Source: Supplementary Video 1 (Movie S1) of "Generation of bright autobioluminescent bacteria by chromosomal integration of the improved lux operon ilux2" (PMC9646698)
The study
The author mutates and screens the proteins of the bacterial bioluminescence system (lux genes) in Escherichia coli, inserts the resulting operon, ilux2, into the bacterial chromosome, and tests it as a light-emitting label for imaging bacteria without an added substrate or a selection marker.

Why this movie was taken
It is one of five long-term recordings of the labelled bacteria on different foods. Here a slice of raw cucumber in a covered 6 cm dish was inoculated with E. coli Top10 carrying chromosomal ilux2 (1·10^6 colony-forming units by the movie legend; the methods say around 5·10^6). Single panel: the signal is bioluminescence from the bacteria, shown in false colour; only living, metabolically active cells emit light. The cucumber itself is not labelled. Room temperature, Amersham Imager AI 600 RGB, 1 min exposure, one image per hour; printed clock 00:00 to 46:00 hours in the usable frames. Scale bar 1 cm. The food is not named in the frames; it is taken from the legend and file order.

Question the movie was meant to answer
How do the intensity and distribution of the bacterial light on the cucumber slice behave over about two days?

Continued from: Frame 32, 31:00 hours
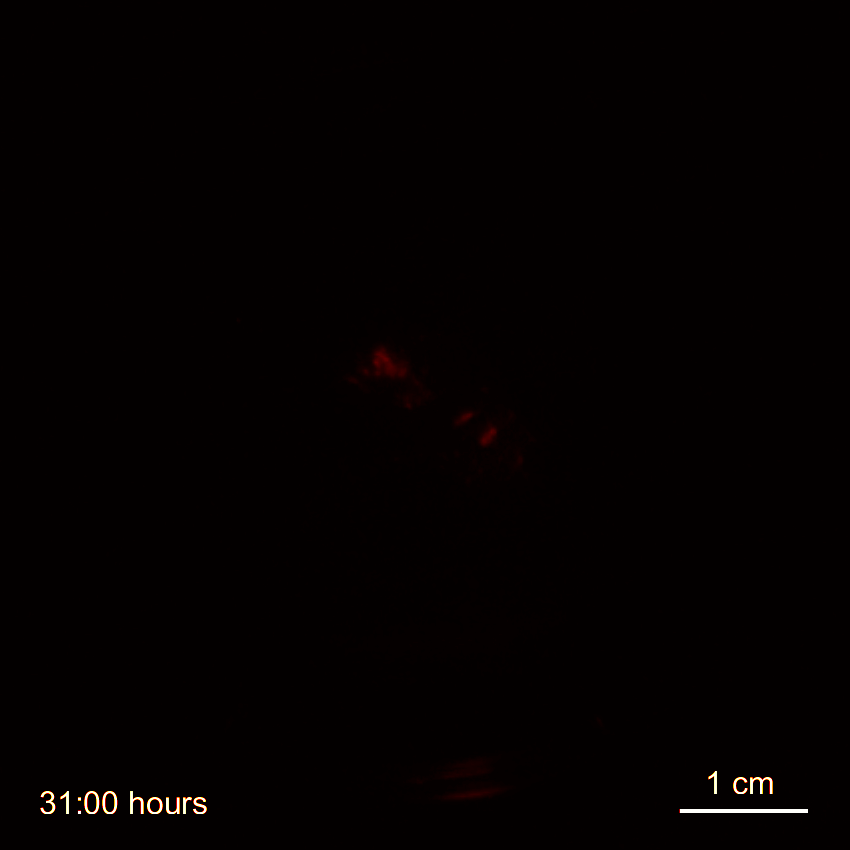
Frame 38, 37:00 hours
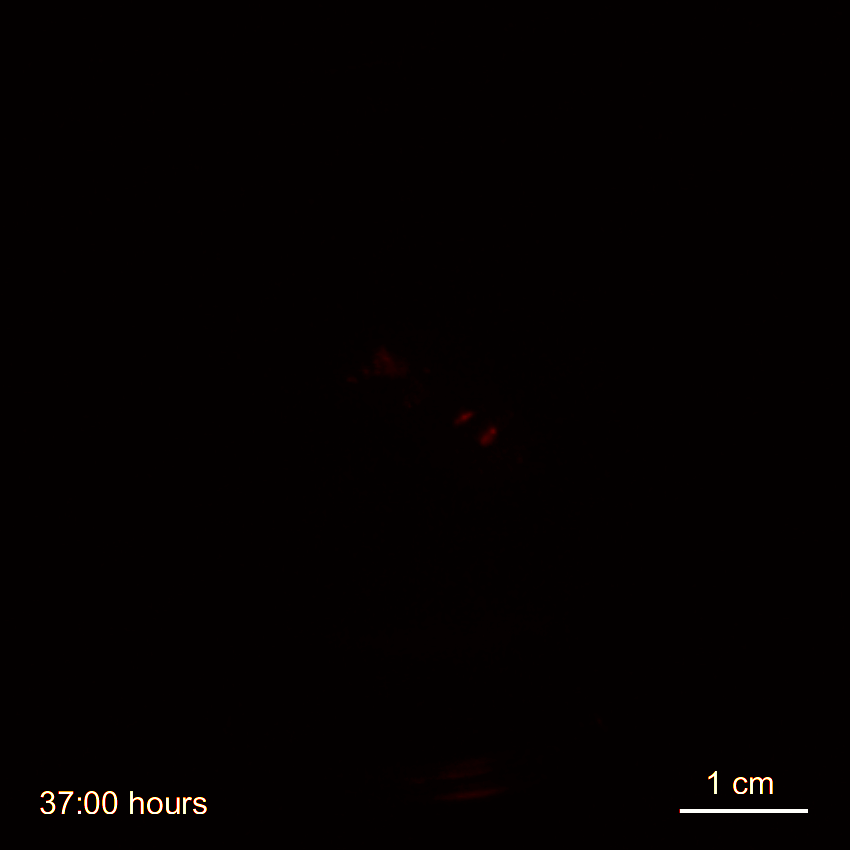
The lobe's E. coli have almost stopped emitting, so two small pockets by the lower gap are now the brightest sites and together slightly outshine the whole lobe. The lobe fades hour by hour to a faint haze, and the last foci in the film nearly vanish. This fits cells deep in starvation or acid stress, keeping too little FMNH2, ATP and NADPH for the lux pathway, but it would look the same if they were dying.

The compact group loses a little light until about 35:00 and then holds, while the short streak beside it brightens slightly from 36:00. By then a small sharp focus also stands out at one end of the group. Either cells there are still dividing slowly or a fresh trickle of sap has revived their metabolism. Neighbours only millimetres apart behaving so differently from the lobe points to local supply, not a slice-wide factor such as temperature.

The streaks on the dish wall keep dimming slowly with the glow at the slice edge, far less than the lobe does, which suits a separate population ageing on its own schedule.

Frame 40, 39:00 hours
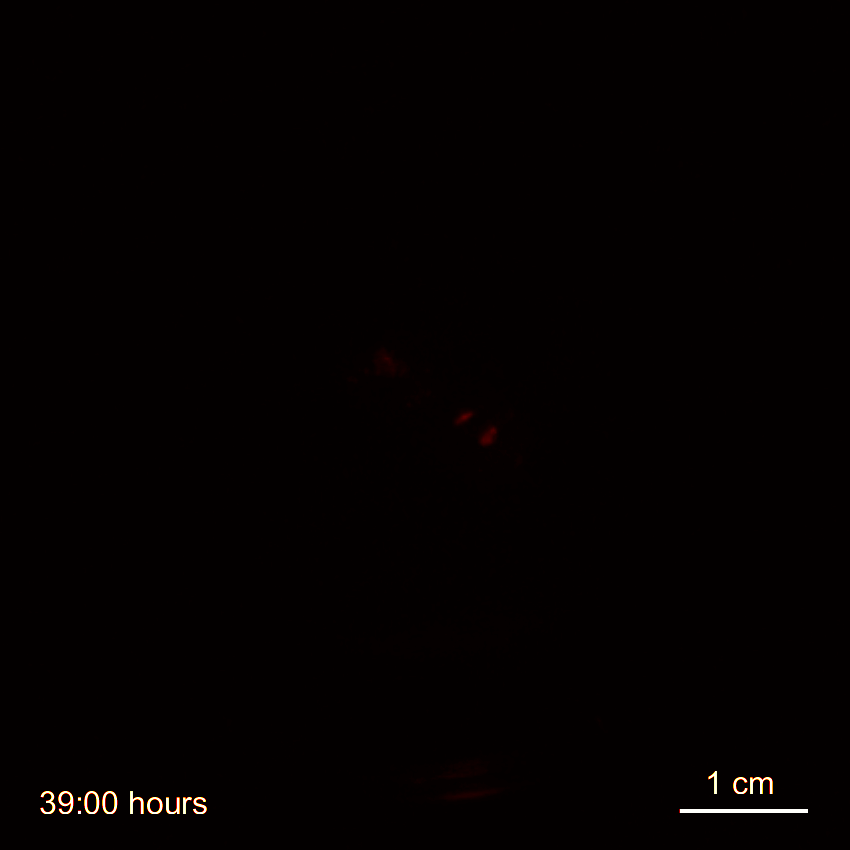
The last two active pockets of E. coli by the lower gap keep their total output nearly steady, but activity shifts within the compact group. The sharp focus at its end, distinct at 37:00 and 38:00, has dimmed by 39:00, while the body of the group glows as strongly as before or slightly more. A submillimetre focus that fades within an hour or two suggests a brief change in metabolism, perhaps as a little sap or oxygen was used up. Slow division, which I offered for its appearance at 37:00, is therefore less convincing, though growth followed by starvation remains possible.

The streak beside the group holds its light, so its cells are probably balancing slow sap supply against maintenance. Elsewhere the decline continues: the lobe loses a little more light, the weak cluster between the upper gap and the centre nearly disappears, and the distant streaks dim slightly. No population reaches new tissue, so what remains looks like local persistence rather than renewed colonisation.

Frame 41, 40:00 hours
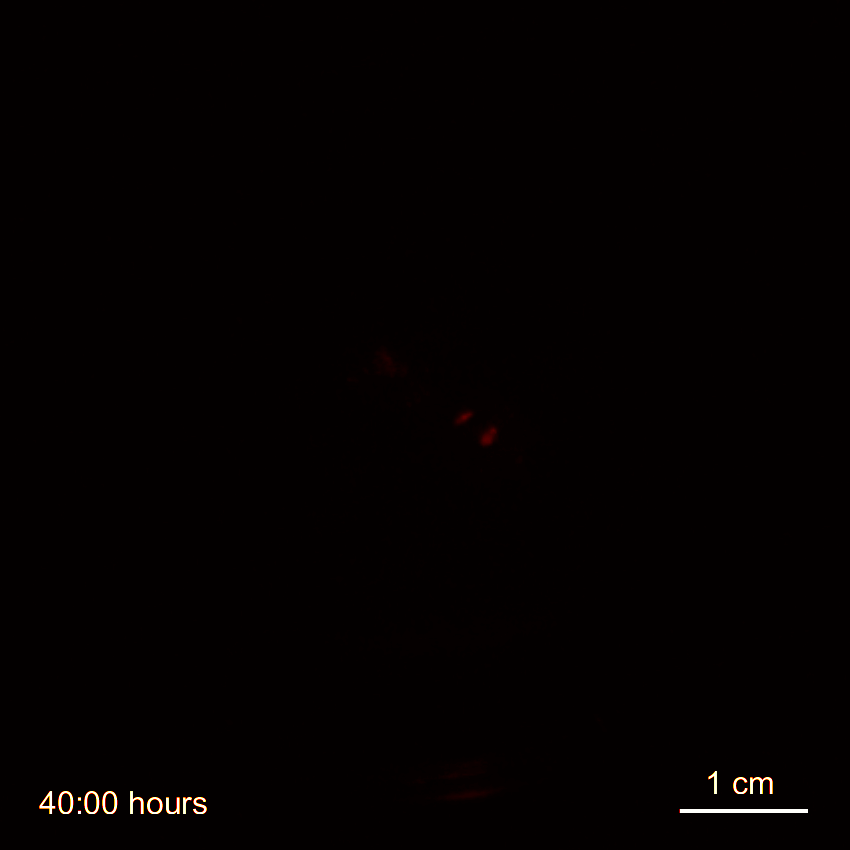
The E. coli in the compact group by the lower gap are becoming slightly more active while the rest of the population continues to fade. The group gains about a tenth in light over this hour, mostly in the body and at the end opposite the earlier sharp focus, after a smaller gain there in the hour before. The streak beside it stays level. FMNH2 is short-lived, so stored substrate could not sustain this glow for long. The cells must still be oxidising some nutrient, probably a trickle of sap, to renew reduced flavin and aldehyde. A rise this small could come from slow division or from slightly better supply per cell, and the light cannot tell which.

The lobe beside the upper gap loses more light, as does the weak cluster between it and the centre, which fits continuing starvation or gradual death. The sharp focus at the group's end hardly recovers, so the new activity lies in a different part of the same pocket.

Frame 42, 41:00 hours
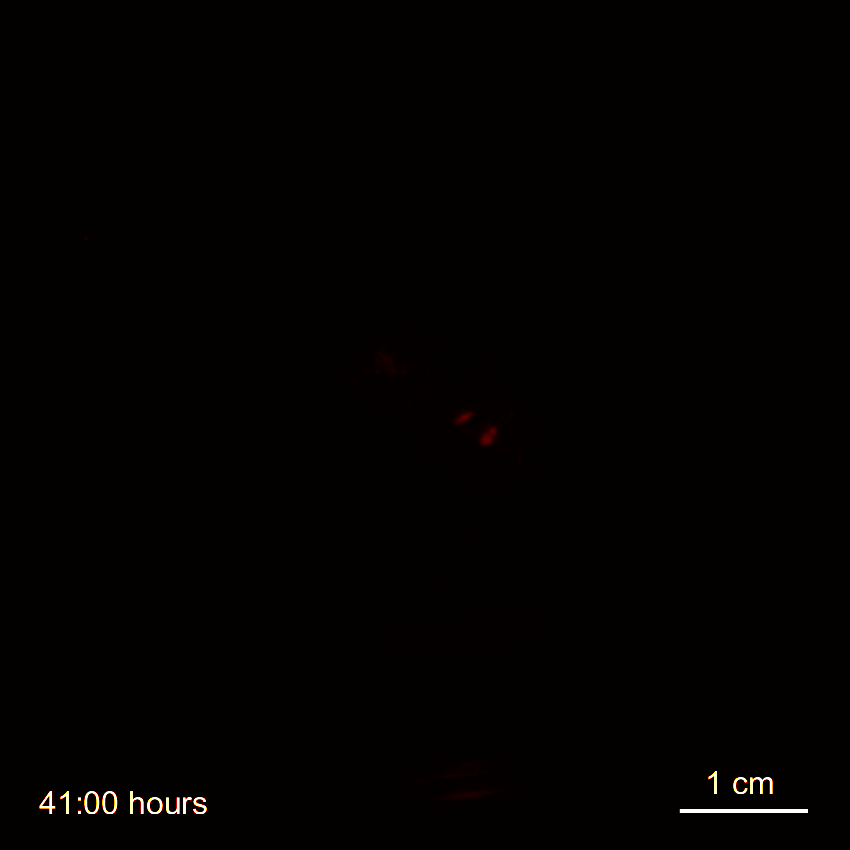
The E. coli in both pockets by the lower gap are now slowly raising their output. The compact group gains about another tenth, again mostly at the end opposite its earlier focus, and the streak beside it brightens by a similar fraction for the first time in several hours. Both keep their positions and extent. Their supply of nutrient and oxygen therefore now probably exceeds bare maintenance, through fresh sap, easier access to air or slow regrowth. That two neighbouring pockets rise together hints at a shared local change.

The lobe beside the upper gap and the weak cluster near it dim slightly again. The lobe lost most of its light hours ago, so this slow tail probably comes from a small remainder of cells living on recycled material, perhaps nutrients released by dead neighbours, or from cells dying gradually. Light alone cannot tell these apart. A barely detectable trace of light beside the compact group is too weak to count as spread.

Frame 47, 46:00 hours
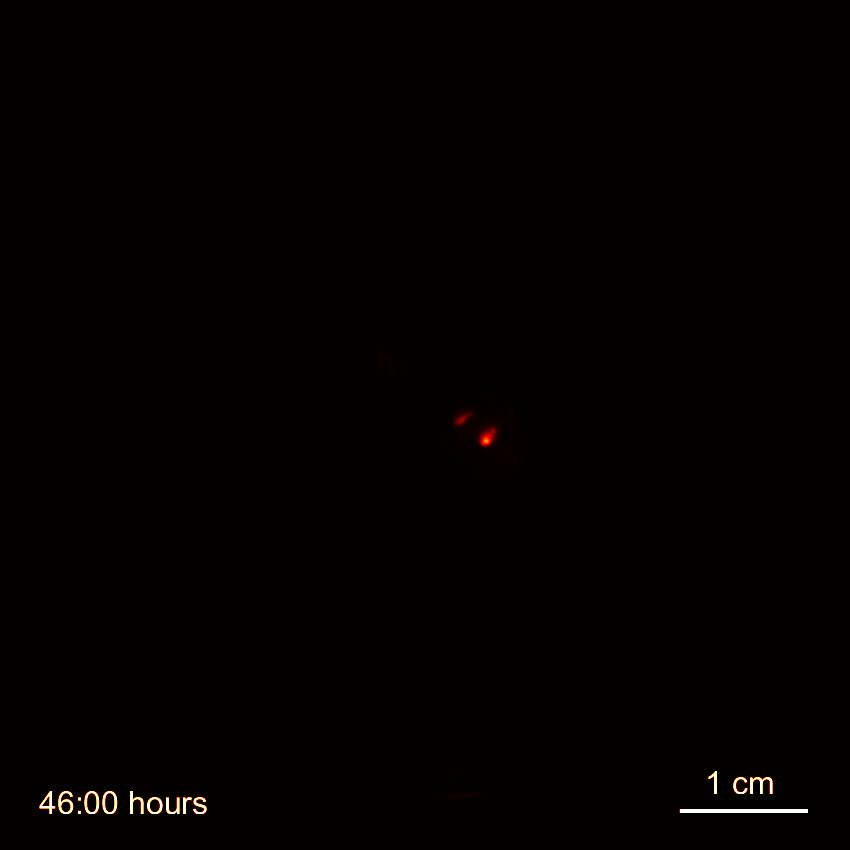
The E. coli in the compact group by the lower gap turn their slow rise into a late, local burst of activity. Their light gains almost a fifth by 42:00, climbs steeply from 43:00 to 45:00 and levels off by 46:00 at nearly three times its 41:00 level, concentrating in a submillimetre focus at one end.

During the steepest part the focus doubles in about an hour and a half. Division that fast would be demanding at room temperature on old tissue, so more FMNH2, aldehyde or oxygen per cell probably contributes. Softening cucumber tissue may have leaked fresh sap, or drying may have let in more air. Some regrowth could add to it.

The streak about 2.5 mm away brightens too, by half or more, and levels off at about the same time. Both pockets therefore probably share a trigger, stronger at the group. The lobe and the streaks on the dish wall meanwhile lose about half or more of what little light they had, so the trigger is still local to this part of the slice. The faint halo around the group appears as it brightens, so it is probably light scattered in the tissue, not spreading bacteria.

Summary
The inoculated E. coli make their own light: LuxAB oxidises FMNH2 and aldehyde with O2, and LuxCDE regenerates the aldehyde using ATP and NADPH. Light therefore reports cell number multiplied by metabolic output, with cucumber sap the probable fuel. At 00:00 the cells glow weakly in one patch. By 01:00 liquid has probably carried some several millimetres outward, into strands, foci and rims around dark gaps, and total light is up by half. The settled cells brighten to a first, broad peak near 05:00, about three times the starting light, probably by leaving lag and beginning to divide, then fade from 06:00. A lobe beside the upper gap rises again from about 14:00, peaks at 18:00, and declines every hour afterwards, probably through local starvation or acid. By 37:00 the brightest sites are two small pockets near the lower gap. Both rise slowly by 41:00; one flares from 43:00 to 45:00 and stays bright at 46:00, the other brightens more modestly, and almost everything else is dark. Growth, metabolism and death cannot be separated by light alone.

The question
The bacterial light neither rises steadily nor spreads across the slice. It comes in waves: weak and patchy at 00:00, broad and brightest at 05:00, concentrated in the lobe at 18:00, two dim pockets at 37:00 and one bright pocket beside a weaker one at 46:00. Total displayed light falls to about 2% of its peak by 40:00, and the late flare regains little of it. After early redistribution, the patch's emitting area shrinks and its brightest site shifts between fixed places. The distant streaks are probably reflections in the dish wall of bacteria at the slice's margin or underside, the only likely late activity outside the patch. On raw potato, in a companion movie, displayed light rises about tenfold to a single main peak at 08:00, so the early, small peak and later local waves are not general to this strain. The movie answers clearly for the pattern on this one slice, but partly for intensity, because the display cuts off the faintest light and there are no replicates. It does not reveal how many bacteria survive, since dark areas may hold living, inactive cells or cells that have moved into the tissue, as reported on cucumber (PMC8169731).

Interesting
1. The compact group flares late, at the end opposite its brief focus at 37:00, and the streak 2.5 mm away brightens with it by half or more. This suggests a shared local release of sap or oxygen, or regrowth of survivors. The flare is clear; its cause is a guess. Adding microdroplets of sugar or extra oxygen, with microsampling for colony counts, would test it.

2. The lobe peaks twice, about 12 to 13 hours apart, while the surrounding film peaks once. Either a dense microcolony grew or the cells switched nutrients; successive light peaks from nutrient shifts are known in lux-labelled E. coli (PMC9496673). I am confident of the timing but not of the cause. A constitutive fluorescent cell marker imaged alongside the light, plus sugar and pH measurements, would separate them.

3. The wall streaks appear around 13:00, peak near 25:00 and fade by 46:00, in step with a dim glow at the slice's nearest edge and not with the lobe. Around the potato slice, wall streaks also peak hours after the upper surface. Hidden bacteria at the margin or underside, feeding on drained sap, are the likeliest source. Imaging from below and swabbing the underside would tell.

